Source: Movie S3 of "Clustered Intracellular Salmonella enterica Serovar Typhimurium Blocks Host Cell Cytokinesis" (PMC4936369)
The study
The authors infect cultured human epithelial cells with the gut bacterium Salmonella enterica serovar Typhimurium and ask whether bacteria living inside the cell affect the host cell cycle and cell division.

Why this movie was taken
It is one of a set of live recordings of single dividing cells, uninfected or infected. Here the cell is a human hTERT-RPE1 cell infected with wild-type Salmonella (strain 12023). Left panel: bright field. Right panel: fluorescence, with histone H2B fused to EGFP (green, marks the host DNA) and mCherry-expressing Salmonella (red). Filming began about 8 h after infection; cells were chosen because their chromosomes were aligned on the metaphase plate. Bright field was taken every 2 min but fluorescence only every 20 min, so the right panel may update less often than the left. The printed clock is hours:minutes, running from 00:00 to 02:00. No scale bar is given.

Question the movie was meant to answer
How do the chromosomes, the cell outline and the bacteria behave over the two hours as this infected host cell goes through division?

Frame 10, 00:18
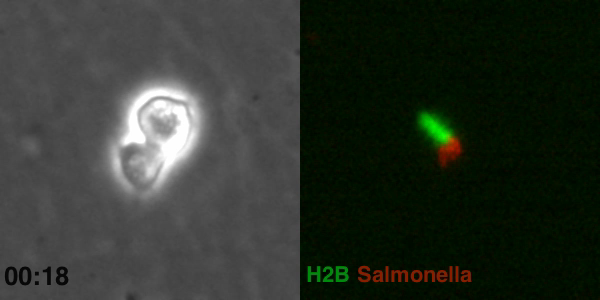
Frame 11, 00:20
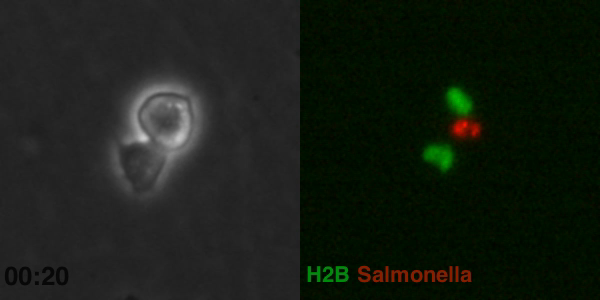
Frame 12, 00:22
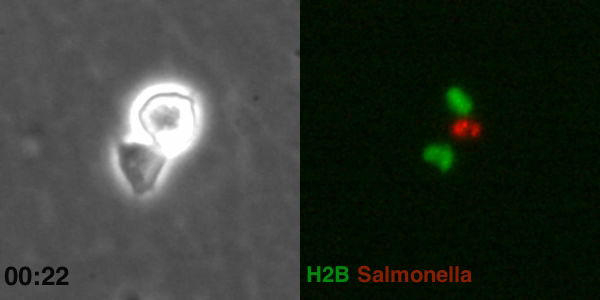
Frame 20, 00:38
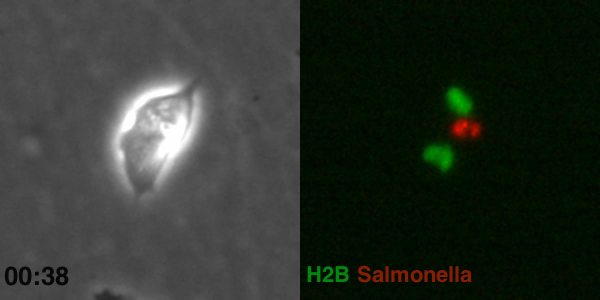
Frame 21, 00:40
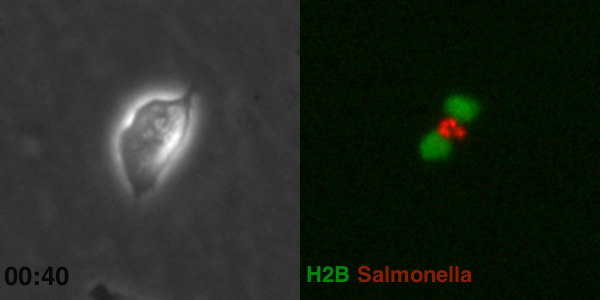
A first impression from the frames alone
A one-sided furrow stalls beside the bacterial cluster and regresses within minutes, leaving an apparently binucleate cell. Seen: one flank is cut deeply by 00:16, while the bacteria-side flank barely indents. The waist stays wide until about 00:26 and is gone by 00:34-00:38. H2B forms two separate masses with no visible bridge. Known: failures caused by a chromatin bridge or an abscission defect usually come after full ingression, with a midbody. Here the waist never narrows to a visible midbody, so inference places the failure at ring closure or anchoring. A bulky vacuole cluster at the equator, or a locally weakened ring, could stop one side from closing. One cell cannot show cause, and one-sided furrows also occur in uninfected cells.

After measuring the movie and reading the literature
Lopsided furrow beside bacteria narrows, then reopens
In the one failing Salmonella-infected cell filmed, the division furrow cut in almost only from the flank away from the bacteria, narrowed the waist about as far as in one uninfected cell, then reopened in about ten minutes and left two nuclei in one outline, a collapse the source paper already reports.

What could not be tested comes first: there is one failing cell, so neither repetition nor cause can be shown. The other two movies are cells that divide, one uninfected and one infected with bacteria away from the equator.

The lopsided furrow is real. On the flank away from the Salmonella the notch deepens from 12 to 30 px between 00:14 and 00:22; on the bacterial flank it stays at 1-4 px from 00:16, near the measuring error. The notch is gone by 00:38, and two H2B masses with no visible bridge remain inside one outline. One part of the description fails: the waist does not stay wide. It narrows to 17-21 px at 00:20-00:26, like the uninfected cell's 19-21 px, and halo spacing agrees that it is not wider. It then reopens from about 00:28 in ten minutes. Lack of a midbody by 00:26 is thus weak evidence of early failure, though failure before closure remains the best inference.

A one-sided start is ordinary: both dividing cells show it (2 of 2), and their lagging flank later deepens. Before collapse the difference is modest. From 00:20 to 00:26 the lagging flank is 2.7 px in the failing cell and 7.1 px in the uninfected one, and a shared marking bias could explain it with probability 0.09. The bacterial flank's failure to follow may therefore be a consequence of collapse.

The cluster lies between the H2B masses on the shallow side at 00:20, the only time sampled; in the infected cell that divides it lies outside that interval. The paper's fixed-cell counts tie microcolonies to binucleation and show midzone proteins displaced. I put interference by the cluster at about 55%, midzone displacement at 22% (they overlap), and chance failure at 18%, since 15-20% of uninfected cells have two nuclei.

Against a simple plug, the cluster's edge is about 10 px from the visible waist, much as in the cell that divides. The waist lies 13 px off the H2B midpoint, against about 1-5 px in the dividing cells. A tilted cell in 2D could give this, so it is only a lead.

The source paper already says the furrow 'formed and collapsed' and shows this cell in Fig 3H. Trapped nanotubes give a similar but slower relaxation. One side note: Fig S2B as printed does not match the text on microtubule bundling, so I did not rely on it. New in detail, from one cell only, are the side, timing, width and offset. Many cells with a membrane or myosin marker in 3D would decide.

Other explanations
1. Midzone or passenger-complex displacement by the cluster, so the furrow is unsupported rather than blocked, about 22%. For: Fig 3A-D; waist 13 px off the H2B midpoint. Against: no such marker in this movie. Overlaps the leading reading and is not separable here.
2. Spontaneous failure, with one-sidedness as ordinary variation or from adhesion, about 18%. For: 15-20% two-nucleus cells in uninfected samples (Fig 1C); 2 of 2 dividing cells start one-sided; lagging-flank difference before collapse is weak; adhesion makes HeLa furrows asymmetric. Against: the cluster is on the shallow side in the one failing cell, a 1-in-2 coincidence by chance.
3. Microtubule bundling by the bacteria, about 2%. The paper's text excludes it in RPE1, but Fig S2B as printed shows high bars for wild type (about 83%) and low for uninfected (about 12%), and its bar pattern looks the same as Fig S2A. I therefore do not count S2B as evidence either way.
4. Chromatin bridge, about 2%. Against: H2B at background between masses at 00:20 and 00:40; a thin or short-lived bridge is not excluded.
5. Artefact (overlap, defocus, hidden membrane), about 1%. For: 2D and a saturated flank. Against: continuous reopening at 2-min steps and the unsaturated frame 11.

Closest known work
PMC4936369 (source, opened): nearest; same cell, reports that the furrow formed and collapsed with the microcolony between the chromosomes. Left as new: side, ten-minute timing, control-like width and off-midplane waist, all from one cell.
PMC4910772 (opened): nearest independent paper; live imaging of long carbon nanotubes in the contractile ring, constriction gradually abrogated, binucleate cell. Same outcome; differs in a fibre spanning both daughters and hours rather than about 10 min. It cites Jensen 1996 on crocidolite, not opened.
PMC2657910 (opened by passages): Chlamydia CT223 transfection blocks cytokinesis, a protein route without a bulky obstacle.
PMC10996137 (opened by passages): Toxoplasma raises binucleate counts, fixed cells.
PMC4949487 (opened by passages): adhesion-driven asymmetric furrows, top v bottom, uninfected.
PMC12013513 (opened by passages): unilateral furrowing in C. elegans, common elsewhere.
PMC5177604 (abstract only): local ECT2 targeting gives unilateral furrows.

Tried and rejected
'Waist stays wide': rejected by hand-marked widths and by halo spacing along the marked line. Automatic halo-to-halo waist search: failed to isolate the waist, not used for widths. One-sidedness as special to infection: rejected for the start, 2 of 2 dividing cells share it. Failure of the bacterial flank to follow as a clear pre-collapse difference: weakened, 2.7 v 7.1 px with P 0.09 under shared bias. Registration as the cause of the waist offset: offsets 0,0 / 6,5 / 9,7 leave 13-14 px. S2 registration by correlation was unstable, so S2 distances carry several px of error. Exposure at 00:20: darker but unsaturated, same shape. Chromatin bridge: none at 20-min sampling.

